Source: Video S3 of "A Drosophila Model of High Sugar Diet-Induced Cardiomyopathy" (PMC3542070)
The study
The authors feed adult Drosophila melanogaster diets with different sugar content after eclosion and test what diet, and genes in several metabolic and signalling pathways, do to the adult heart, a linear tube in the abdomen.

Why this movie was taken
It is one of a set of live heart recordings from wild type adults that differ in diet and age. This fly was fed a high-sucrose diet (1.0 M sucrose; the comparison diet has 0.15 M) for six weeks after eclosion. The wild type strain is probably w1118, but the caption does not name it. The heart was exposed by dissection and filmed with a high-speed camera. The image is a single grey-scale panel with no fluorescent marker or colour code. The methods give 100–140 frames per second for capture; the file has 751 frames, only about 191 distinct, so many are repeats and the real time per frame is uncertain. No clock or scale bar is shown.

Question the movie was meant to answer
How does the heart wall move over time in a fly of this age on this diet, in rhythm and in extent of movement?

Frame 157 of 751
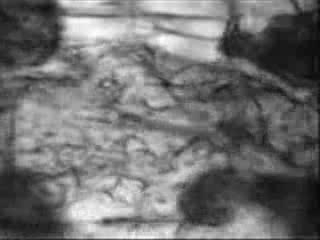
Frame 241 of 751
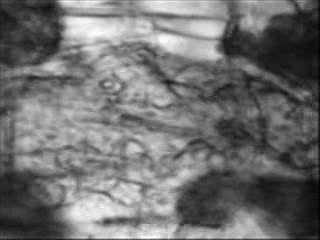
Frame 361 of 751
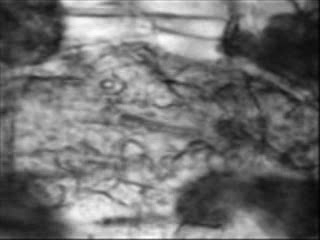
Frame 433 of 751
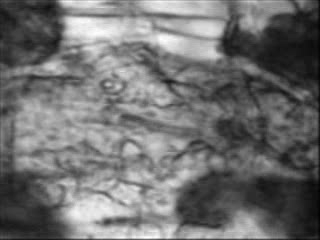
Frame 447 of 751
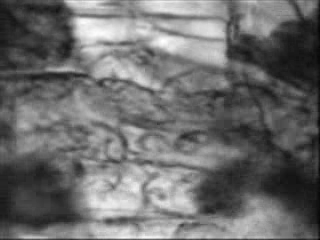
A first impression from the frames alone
A long, fully relaxed pause follows a slowing fast train and ends with an immediate strong beat. Seen: intervals lengthen to 8, 12 and 30 frames (beats near 161, 173, 203), then no full beat occurs for 244 frames. The wall rests in its relaxed shape, and the first beat at 447 is strong and recoils promptly. Known: the fly heart is myogenic, and in other pacemaker tissues fast firing can suppress later firing. Inference: failure lies upstream of contraction, as overdrive suppression, pacemaker silence or exit block, and not in failing shortening or relaxation. The background does not mention pauses of this kind; whether they recur in this group is unknown. One fly cannot separate sugar from age.

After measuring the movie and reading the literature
Ten-second heart standstill, with two faint movements
In one six-week-old fly on a high-sugar diet, a fast, slowing run of heartbeats gives way to almost ten seconds without a full beat, a kind of standstill the authors already report, and two faint movements of unknown cause occur during it.

What cannot be tested comes first: with no calcium, voltage or pacing data, and only part of the heart in view, the cause of this pause is open. It is one pause in one fly.

The adult fly heart is a myogenic tube, and old hearts are known for rapid runs and standstills. This movie shows both. Full beats come every 6-12 frames, then one after 30; none occurs from 203 to 447, after which beats return every 16-32 frames. All 12 beats after the pause are full-sized; the first is no stronger than the rest. The stillness is not repeated frames.

The paper supplies a clock. Six beats in the bottom strip of Fig 2A (5 seconds, HSD, 6 weeks) fit only beats 133-203 of this movie and give 25 frames per second. The pause thus lasted about 9.8 s, and the authors plotted its onset. Their text names 'asystolic periods' in six-week flies, worse on high sugar, and cites this video. The main finding is therefore in the paper.

Two points in the first reading need correcting. First, the wall does not simply rest. It relaxes on for a second or so, and at 245-257 the heart band shifts by 1.3-1.5 px at left and middle and about half that at right, against 0.05-0.07 px in quiet frames. A fainter shift at 361 moves mostly dark tissue and rings. The first resembles a movement at 7-11, just before the train (r = 0.89), but resembles a full beat poorly (r = 0.17-0.26), and the lower wall does not move inward. The second does not resemble a beat (r about -0.27). A passive tug by nearby muscle is therefore at least as likely as weak activation.

Second, overdrive suppression is not favoured. It predicts a slow restart that quickens; here intervals lengthen from 22-24 to 32 frames, with one of 16 afterwards, and the pause follows a lone beat. One pause cannot rule it out.

What survives is the inference that failure lies upstream of shortening, since full beats return at once. Conduction block, and asystoles, are described in genetically altered fly hearts (PMC6908436), so even incomplete activation here would be a new case of a known kind.

None of five other movies has a comparable pause; the chico1 heart reached 72 frames without a fast train before it. No second six-week movie exists, so sugar and age cannot be separated.

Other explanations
(a) Overdrive suppression (the reader's lead), 15%. For: a fast train (intervals 6-12 frames, 0.24-0.48 s) came earlier. Against: a slow restart that quickens is expected; intervals instead begin at 22-24 and lengthen to 32, then one of 16. The pause follows a lone beat after a 30-frame gap, not the fast train directly. The GMH5 movie has irregular fast runs (median 12 frames) and no gap over 32. Not excluded, n=1. (b) Passive pull by body-wall, alary or gut muscle as source of the faint movements. For: poor match to a beat in both (r 0.17-0.26; -0.26 to -0.28), lower wall not moving inward, and the 361 event moving dark tissue and rings. Against for 245: motion centred in the heart band, upper-left dark tissue nearly still, and a matching movement right before the train. About 55% for 245, 75% for 361. (c) Failed shortening or relaxation, under 5%: 12 of 12 beats afterwards are full-sized. (d) Frozen or repeated frames, under 2%: checks and Fig 2A. (e) Dissection damage or low oxygen: possible contributor (about 20%), untestable.

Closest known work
Nearest: PMC3542070 (source; passages opened): same recording, asystole named and its onset plotted. Left as new: only the full 9.8 s length, the lack of warm-up, and two faint movements of unknown cause. PMC6908436 (opened): fly hearts with Mbl or Bru-3 changes show arrhythmia and partial or total conduction block, total block being when at least one segment stops contracting, and stj overexpression gives asystoles; differs in cause and in recording two segments. PMC5459509 (opened): old wild-type hearts have triggered action potentials, mutants bursts, matching wall movement 1:1; no post-train pause in the passages read. PMC3368905 (opened): says celecoxib often stops the fly heart abruptly with sudden resumption; drug-induced. PMC7324573 (opened): recovery after optogenetic arrest. PMC10984821 (opened): no match for asystole or pause. PMC12965717 (opened): high-fat-diet arrhythmia, no pause in passages found. PMC4332283 (abstract only): post-pacing overdrive suppression in guinea pig.

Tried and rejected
Frozen or duplicated frames (rejected: checks, Fig 2A). The 12-frame ripple and step at 301 as motion (attributed to codec key frames). An event near 743 as another of the 245 kind: flow r = -0.34 with it. Whole-frame detector for small events: finds 245 at 12% of a beat but misses 361 and the movement at 7-11, so its zero counts in other movies do not exclude similar faint events; its hits in the GMH5 movie lie in uneven fast runs. My earlier draft called the 245 event contraction-like and rated residual activation most likely; narrowed here because of the low correlation with full beats and the lower-wall direction. Flow for large moves is unreliable, so the full-beat comparison is rough and no percentage shortening is claimed.

